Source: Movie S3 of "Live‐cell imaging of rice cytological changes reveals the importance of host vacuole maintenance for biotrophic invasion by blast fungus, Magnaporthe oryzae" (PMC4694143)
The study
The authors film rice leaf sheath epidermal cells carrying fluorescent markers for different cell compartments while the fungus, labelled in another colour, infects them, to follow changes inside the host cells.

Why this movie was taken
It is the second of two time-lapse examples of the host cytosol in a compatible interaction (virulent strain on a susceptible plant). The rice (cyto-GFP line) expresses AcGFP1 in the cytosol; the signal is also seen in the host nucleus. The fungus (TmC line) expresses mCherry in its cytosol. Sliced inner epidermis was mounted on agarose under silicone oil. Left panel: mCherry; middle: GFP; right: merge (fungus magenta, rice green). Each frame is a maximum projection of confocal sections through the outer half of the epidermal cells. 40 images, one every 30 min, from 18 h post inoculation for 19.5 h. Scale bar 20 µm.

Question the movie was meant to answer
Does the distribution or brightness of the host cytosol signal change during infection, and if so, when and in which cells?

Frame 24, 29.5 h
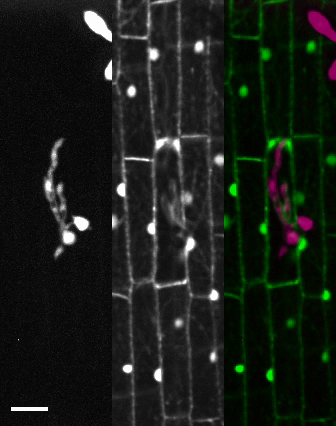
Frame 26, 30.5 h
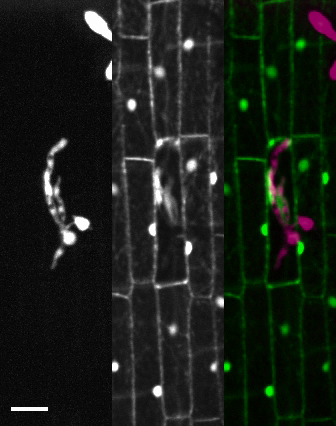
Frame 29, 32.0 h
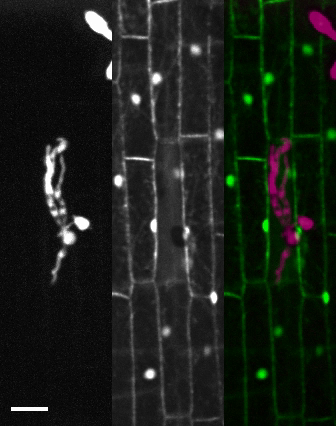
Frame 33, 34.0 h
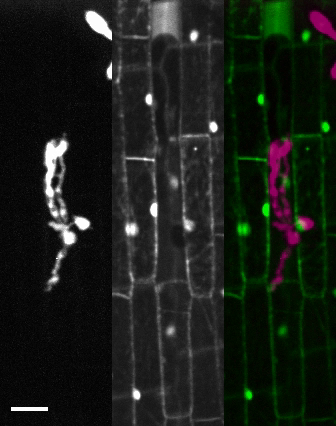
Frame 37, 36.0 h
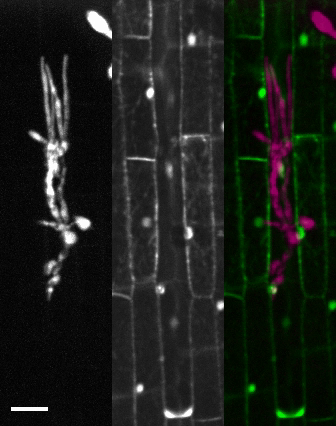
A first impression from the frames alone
Front hyphae wait about 4.5 h at the end wall, then three break through together as the next cell collapses. Seen: the leading tip reaches the end wall by 29.5 h. It bends and thickens there, and no mCherry lies clearly beyond it until a faint point at 34.0 h. The cell ahead loses its vacuole between 34.0 and 34.5 h. At 34.5 h only a stub has crossed, and by 35.0 h three straight, parallel hyphae extend well into the dead cell. Inference: several tips released within one or two frames suggests a shared gate. Loss of turgor or of a cytosolic barrier in the cell ahead, or a nutrient cue, could open it, rather than each tip finishing its own wall crossing. The opposite order (a hidden crossing kills the cell) is also possible.

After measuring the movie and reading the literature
Fungus pauses at cell wall, then crosses
At one end wall, rice blast hyphae wait 4.5 to 5 hours and then push into the next rice cell within about an hour as it collapses, but five other neighbouring cells were entered while still intact, so collapse is not a general gate for crossing.

Two limits first. The imaging covers only the outer half of the cells every 30 min, and nothing was perturbed, so causes are untested.

After filling its first rice cell, the blast fungus must pass a wall to reach the next. In Movie S3 the leading hypha reaches the end wall at 29.0-29.5 h. mCherry beyond it stays at noise to 33.5 h; a point shows at 34.0 h, a stub at 34.5 h and three straight hyphae at 35.0 h. The wait of 4.5-5 h and the fast release are real. Only two entry sites are resolved at the wall, not three.

The proposed gate, collapse of the cell ahead, does not hold. Among six neighbours with a host marker, mCherry is at or past the wall before collapse in five: three in S3, one in S2, one in S5. In S2 pegs cross at about 36 h, hyphae lengthen at different times, and collapse comes at about 44 h. In S1 tips emerge one after another. These meet the first reader's refuting condition. In projection, a tip lying beneath a neighbour could mimic entry, so the lateral cases are weaker.

The sixth is the target cell. Its vacuole was shrinking by 32.5 h, two hours before its contents mixed, and in that frame a GFP spot formed on the wall at the later right-hand entry. I infer host cytosol gathered at a thin peg; Figs 1C and S1B show such gathering at entries. Spot and shrinkage share a frame, so their order is unknown, and the background changes slightly in that frame.

Several results count against my reading. No mCherry shows past the wall until 34.0 h. A second tip into the left neighbour appears only as that cell collapses. The lower hypha grows about 3 µm/h in an intact cell, against 30 µm/h in the collapsed one, so collapse may aid outgrowth; but S2 hyphae lengthen about 39 µm in 2 h before collapse. The long pause is not universal: S5 waits about 1 h.

The hold is known. The nearest paper, PMC8248803, reports 1.3-2.5 h between first-cell vacuole rupture and spread in six infections. Here the spot comes 1.5-2 h after rupture, visible mCherry 3-3.5 h after. The source paper reports vacuole shrinkage and collapse in second cells, but in what I read not this wait or paired release. What is left as new is one cell's order of events, and I rate it low.

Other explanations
1. Collapse of the cell ahead opens a shared gate for crossing: 5%. For: in the target cell two sites release within 0.5-1 h of mixing; the lower tip into S3 left also appears at the collapse frame, 37.0 h. Against: entry before collapse in 5 of 6 neighbours; first mCherry in the target cell precedes mixing; S1 tips emerge one by one (35.0, 36.0 h; lengthening 37.5 and 38.5-39 h).
2. Crossing is independent, but collapse speeds OUTGROWTH: 10%. For: about 30 µm/h in the collapsed target cell against about 3 µm/h for the lower tip, 32.0-37.0 h; the lower tip into S3 left lengthens 10 px after collapse. Against: S2 hypha lengthens 14 to 82 px (about 39 µm, 35 px bar) in 2 h before collapse; the S3 upper-left tip moves 11 px in 30 min in an intact cell; the middle tip into S3 left does not lengthen after collapse (x 39 to 43).
3. The cell ahead starts dying without penetration and is entered later: 10%. For: shrinkage before visible mCherry, 1 of 6 cells. Against: simultaneous GFP spot at the entry; 5 of 6 show no shrinkage before entry; published uninvaded neighbours of dead first cells stay viable.
4. Depth artefact, a fully hidden earlier hypha in the cell ahead killing it: counted within the best explanation as a variant; only the outer half was stacked. A red background drop at 32.5 h (10.9 to 7.4) suggests an imaging change in that same frame, a caution for the spot's first value, though the spot and band persist.

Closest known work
NEAREST: PMC8248803 (opened in excerpts): hyphae pressed to the wall do not enter neighbours for over an hour after first-cell vacuole rupture; 1.3-2.5 h in six infections; growth becomes more filamentous after host death. Same: the hold, then spread after first-cell death; the S3 GFP spot comes 1.5-2 h after first-cell mixing, visible mCherry 3-3.5 h after, LONGER than their range. Differs: not timed against the cell ahead.
PMC8323886 (opened in excerpts): swelling at junctions and 0.6-0.8 µm pegs at pit fields, needed even in killed tissue. Differs: review, no timing against neighbour collapse.
PMC4802709 (opened in excerpts): invaded cells lose viability by the time hyphae move on.
PMC5053420 (opened in excerpts): RBF1 re-induced in hyphae about to invade a neighbour.
PMC12164592 (abstract only): Pmk1 regulates PWL2 during movement at pit fields.
LEFT AS NEW: only the order in one cell, shrinkage 1.5 h before visible mCherry with a spot at the contact.

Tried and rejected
Repeated frames: none. Drift: small; one automatic value of about 29 px was a failed fit, bounded search gave 0 px. Bleed-through as cause of the GFP spot: rejected. Bright pixel at 32.5 h (x 70, y 127): one-frame noise. Three separate crossings: two resolved. Automatic S2 right-side values after 40.0 h mix in the left hypha, so pictures were used. Automatic leftmost-tip value for the middle tip of S3 left at 37.0 h differs between checks (42) and 38 (48, gap in signal), so it is not used for a retreat. S4 viewed, not timed. No paper found on synchronous multi-tip crossing.

